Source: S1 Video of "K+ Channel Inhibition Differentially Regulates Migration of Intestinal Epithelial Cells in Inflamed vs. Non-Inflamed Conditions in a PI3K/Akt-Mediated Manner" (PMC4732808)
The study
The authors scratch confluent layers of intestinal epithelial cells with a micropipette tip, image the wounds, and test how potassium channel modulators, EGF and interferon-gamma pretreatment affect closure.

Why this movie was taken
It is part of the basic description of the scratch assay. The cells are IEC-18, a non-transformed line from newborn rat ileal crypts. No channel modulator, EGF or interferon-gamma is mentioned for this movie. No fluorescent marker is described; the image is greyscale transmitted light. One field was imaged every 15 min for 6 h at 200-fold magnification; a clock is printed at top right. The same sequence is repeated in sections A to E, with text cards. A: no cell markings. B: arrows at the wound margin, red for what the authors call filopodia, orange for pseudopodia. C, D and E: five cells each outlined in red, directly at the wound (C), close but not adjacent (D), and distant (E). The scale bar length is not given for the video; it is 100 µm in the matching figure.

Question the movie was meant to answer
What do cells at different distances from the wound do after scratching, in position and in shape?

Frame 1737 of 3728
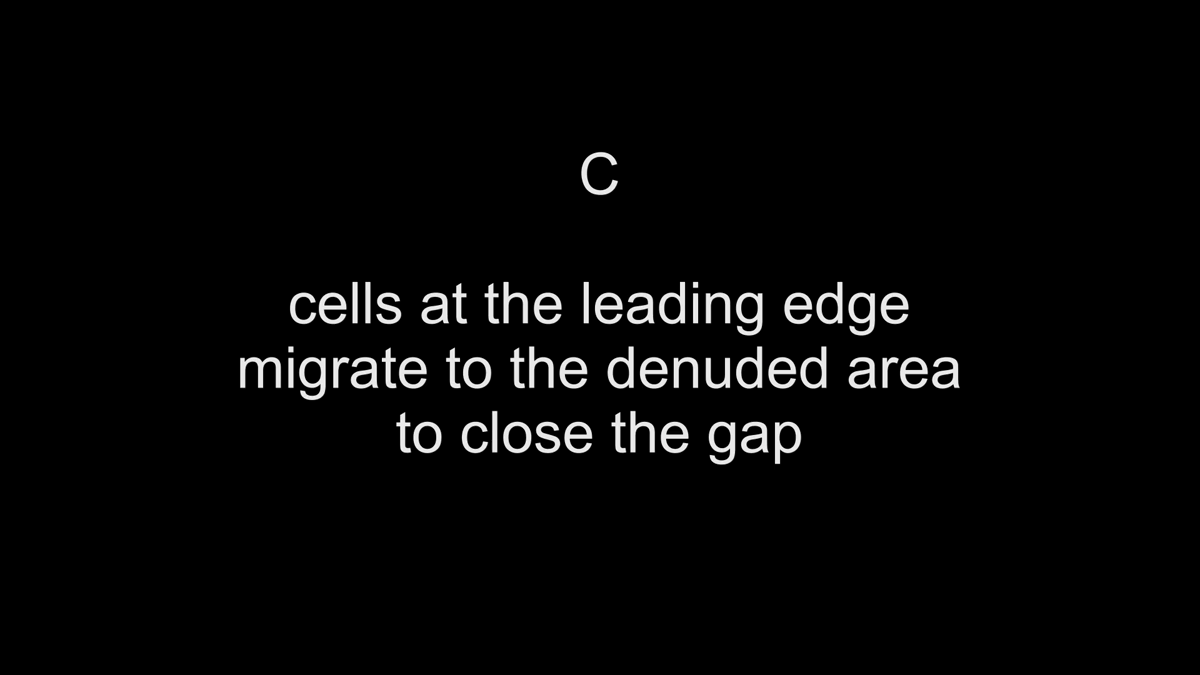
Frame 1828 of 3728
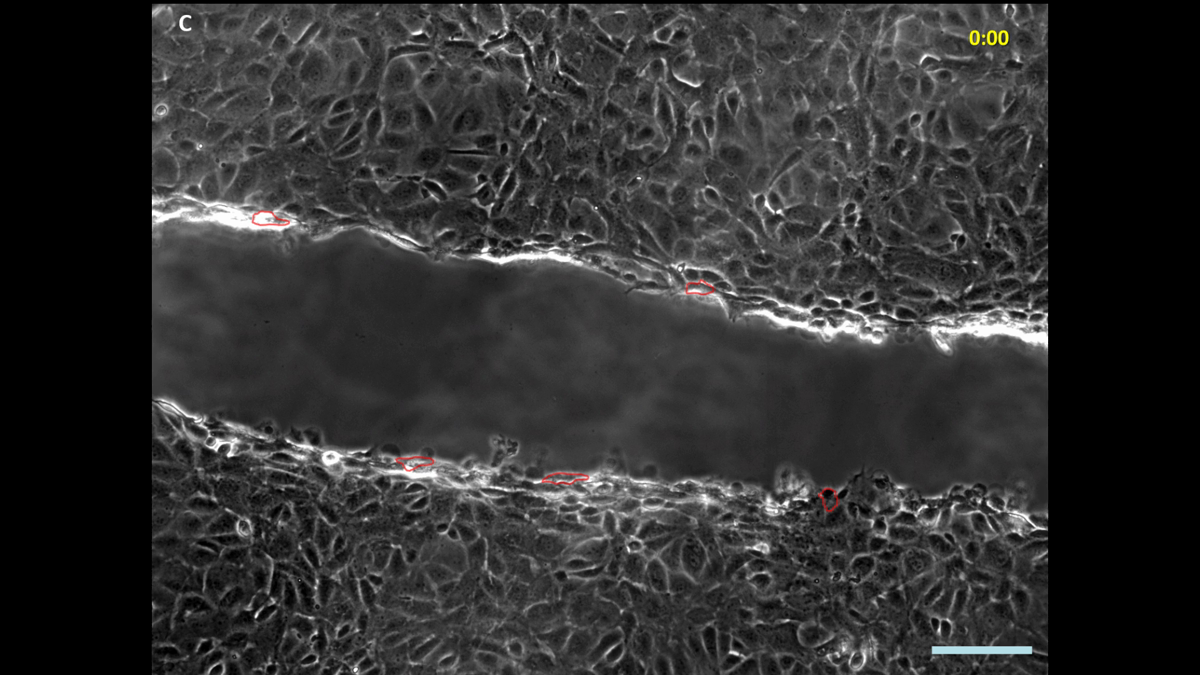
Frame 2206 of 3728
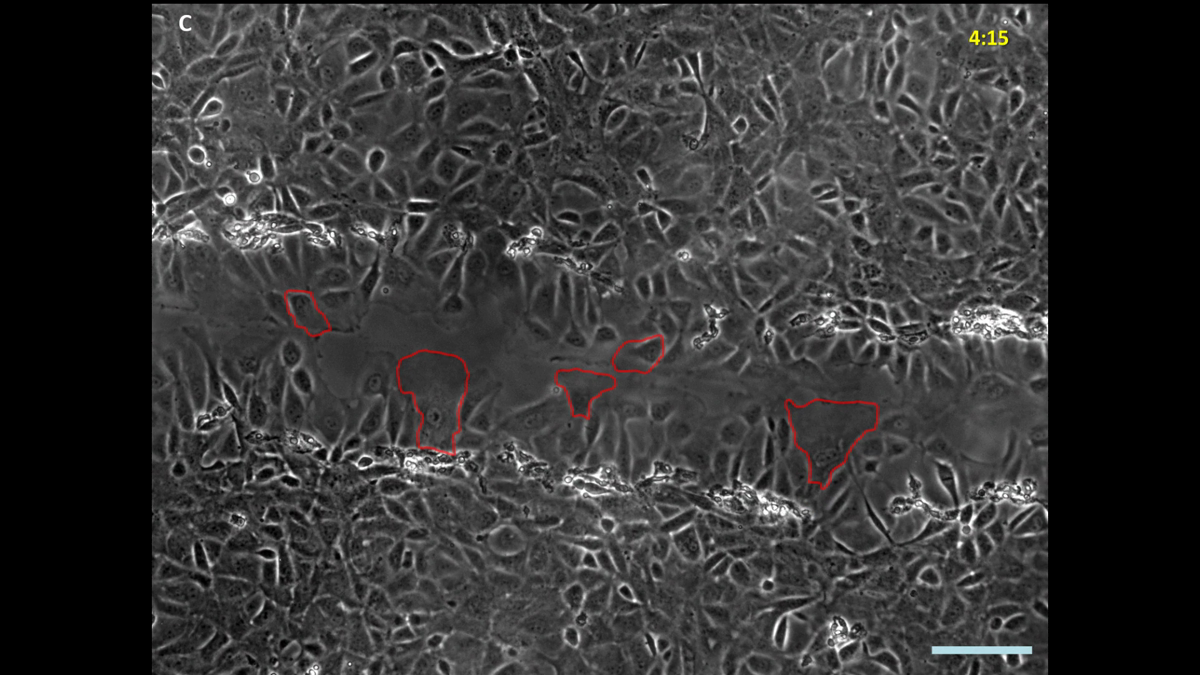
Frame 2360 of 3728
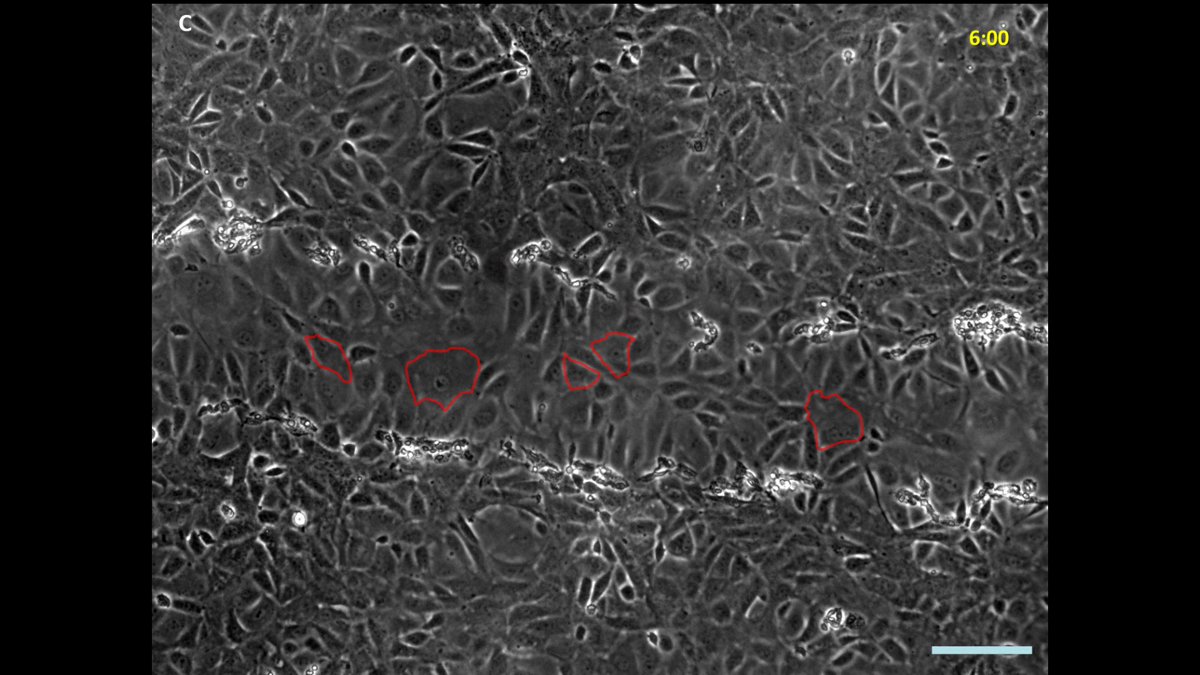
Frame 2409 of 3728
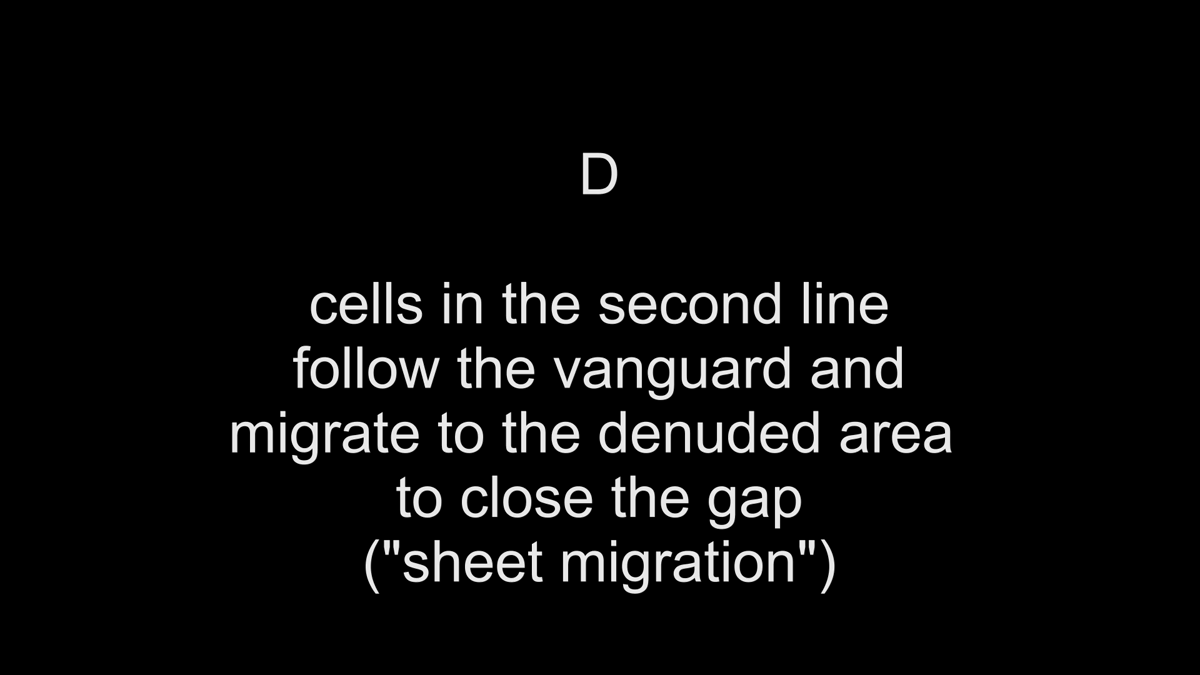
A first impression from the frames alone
The smallest margin cell becomes one of the broadest fans near a site where smooth patches open behind the front. Seen: the compact right lower cell stays smallest until about 2:00, then spreads into a fan roughly 90 µm wide by 4:15 and later narrows. In the same part of the lower margin, two smooth, bright-bordered patches open between about 1:30 and 3:00, separated by a long thin cell. Inference: either strong leader traction opens or stretches the sheet behind, or loss of attachment at the rear frees this cell to spread. The order would distinguish them. The background does not mention breaks or extreme stretching behind the edge.

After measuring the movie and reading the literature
Late-spreading wound cell beside two opening patches
At one site in one scratched gut-cell layer, two smooth patches open just behind the wound edge, one of them measurably before a nearby late-starting cell spreads into a wide fan, so that cell's spreading did not start that patch; whether the two are linked at all is untested.

One event was examined: one late-spreading cell and two patches at one site of one IEC-18 scratch. The event is real; the proposed cause is not supported, and no other movie can test it.

The tests that would establish a mechanism are missing: tension, adhesion, a membrane marker, replicates. The one test of a general rule that could be made went against it. Only 1 of about 4 gaps in the debris rims shows patches, so a broken rim alone does not open the sheet.

The fan's outlined area goes from 1,405 um2 at 2:00 to 5,488 at 4:45, about 100 um wide. Its lamella front runs at about 8 um/h until 2:00, then 37 um/h for half an hour. It is not exceptional. Another margin cell reaches 5,573 um2 and is shown in Fig 1C, and 6 of 21 stretches of the lower margin were as fast at that time, only two of them in the fan. Its early outline is doubtful and the final narrowing partly a sudden redraw.

The patches are visible without overlays. The right one arises at a debris site and grows from 1:15 to 2:00, 4-fold by hand and 2.2-fold by watershed, before the fan's burst. The left is visible by 2:00, but its lead could not be confirmed automatically. Two cells separate the patches from the fan, and the other large fan has none behind it. The fan's tail stays at the rim until about 3:45, after most spreading. So neither fan traction nor tail release fits the order.

The likeliest account of the patches is local parting: rim pieces drift apart and front cells move on, while the sheet behind stays within about 2 um to 3:00. That motion is seen; the cause is inferred. Whether glass was bare or covered by a very thin cell cannot be told in phase contrast; a flat nucleated cell later fills the left patch. Whether the fan is linked to this parting is untested, and independence is at least as likely.

The paper reports margin shape change and thinning and outlines this field in S1 Fig A, without mention of patches; Figs 2-4 and S2 add nothing on them. Leaders primed from behind are the nearest known result (PMC6110746); gaps behind leaders and stretch-made holes are also known. Left as new is the order of events at a single site.

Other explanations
As link between fan and patches: (1) Fan traction opened the patches, 6%. For: same neighbourhood, both grow after 2:15. Against: right patch precedes the burst by about 45 min; two cells between; the other large fan has no such patch (1 of 2 large fans has one). The left patch's lead is not proven. (2) Loss of the fan's rear hold freed it to spread, 6%. Against: the tail remains at the debris to about 3:30-3:45, with area already about 5,100 um2. An earlier hidden release cannot be excluded. (3) Shared rim break, 35%. (4) Independent, 50%: margin speeds up at many places near 2:00 and the paper's closure rate is slow in hour 1 and peaks at 3 h. (5) Drift, focus or overlay artefact, under 3%: same structures in C and D; far sheet moves under 3 px in y up to 3:00. As nature of the patches: very thin cell rather than bare glass, about 45% left, 35% right. Grey level cannot decide (left patch 50-57, fan lamella 49-51, bare wound 54-57). For thin cells: a faint line in the right patch from 2:45, a nucleus in the left from about 4:30, authors' polygons at 3 h. For an opening: bright inner halos and later re-covering as a dark wedge cell flattens.

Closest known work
Nearest: PMC6110746 (opened, passages): MDCK leaders emerge after a delay, and traction and stress rise in rows 2-6 behind before the leader shows; pulling from behind induced protrusion. Same: change behind the edge before a leader-like lamella. Differs: barrier removal, forces measured, no holes in the passages read. PMC8918985 (opened, passages): fish keratocyte sheets with apparent gaps behind leaders, bridged by non-adherent cells; the gap moves along with the sheet. Differs: fish scales, basal gaps by IRM/confocal, no scratch. PMC13469578 (opened, passages): model of spontaneous hole formation by local stretching, on low but not high friction. Differs: no wound edge. PMC7723264 (abstract only): keratinocytes bypass obstacles in scratch wounds. PMC4732808 (source, opened). Left as new: only the recorded order at one site, a patch opening behind the edge of an IEC-18 scratch about 45 min before a neighbour's late spreading.

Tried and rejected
Against or unusable: threshold region growing for patch area leaked and filled its window (3,700-5,200 px at every time), discarded. Watershed worked for the right patch to 2:15, was unstable after (201 or 448 at 2:30 by smoothing) and failed for the left. Whole-field smooth-patch map found the left patch at 3:00 and 4:00, missed the right, and marked ordinary flat cells. Grey level does not separate glass from lamella. Rim-break test: 1 of about 4, against a general rule. Burst test: 6 of 21 bands fast, against the fan being unique (band 525-565 excluded because the detector hit its search limit). Front values in a check for band 900-950 after 2:15 and the big-fan band after 2:45 are detector failures. Outline areas for two upper/middle cells are unreliable where outlines merge, 5:00-6:00. A dark area behind the upper margin is partly an outlined cell, not a matching hole.

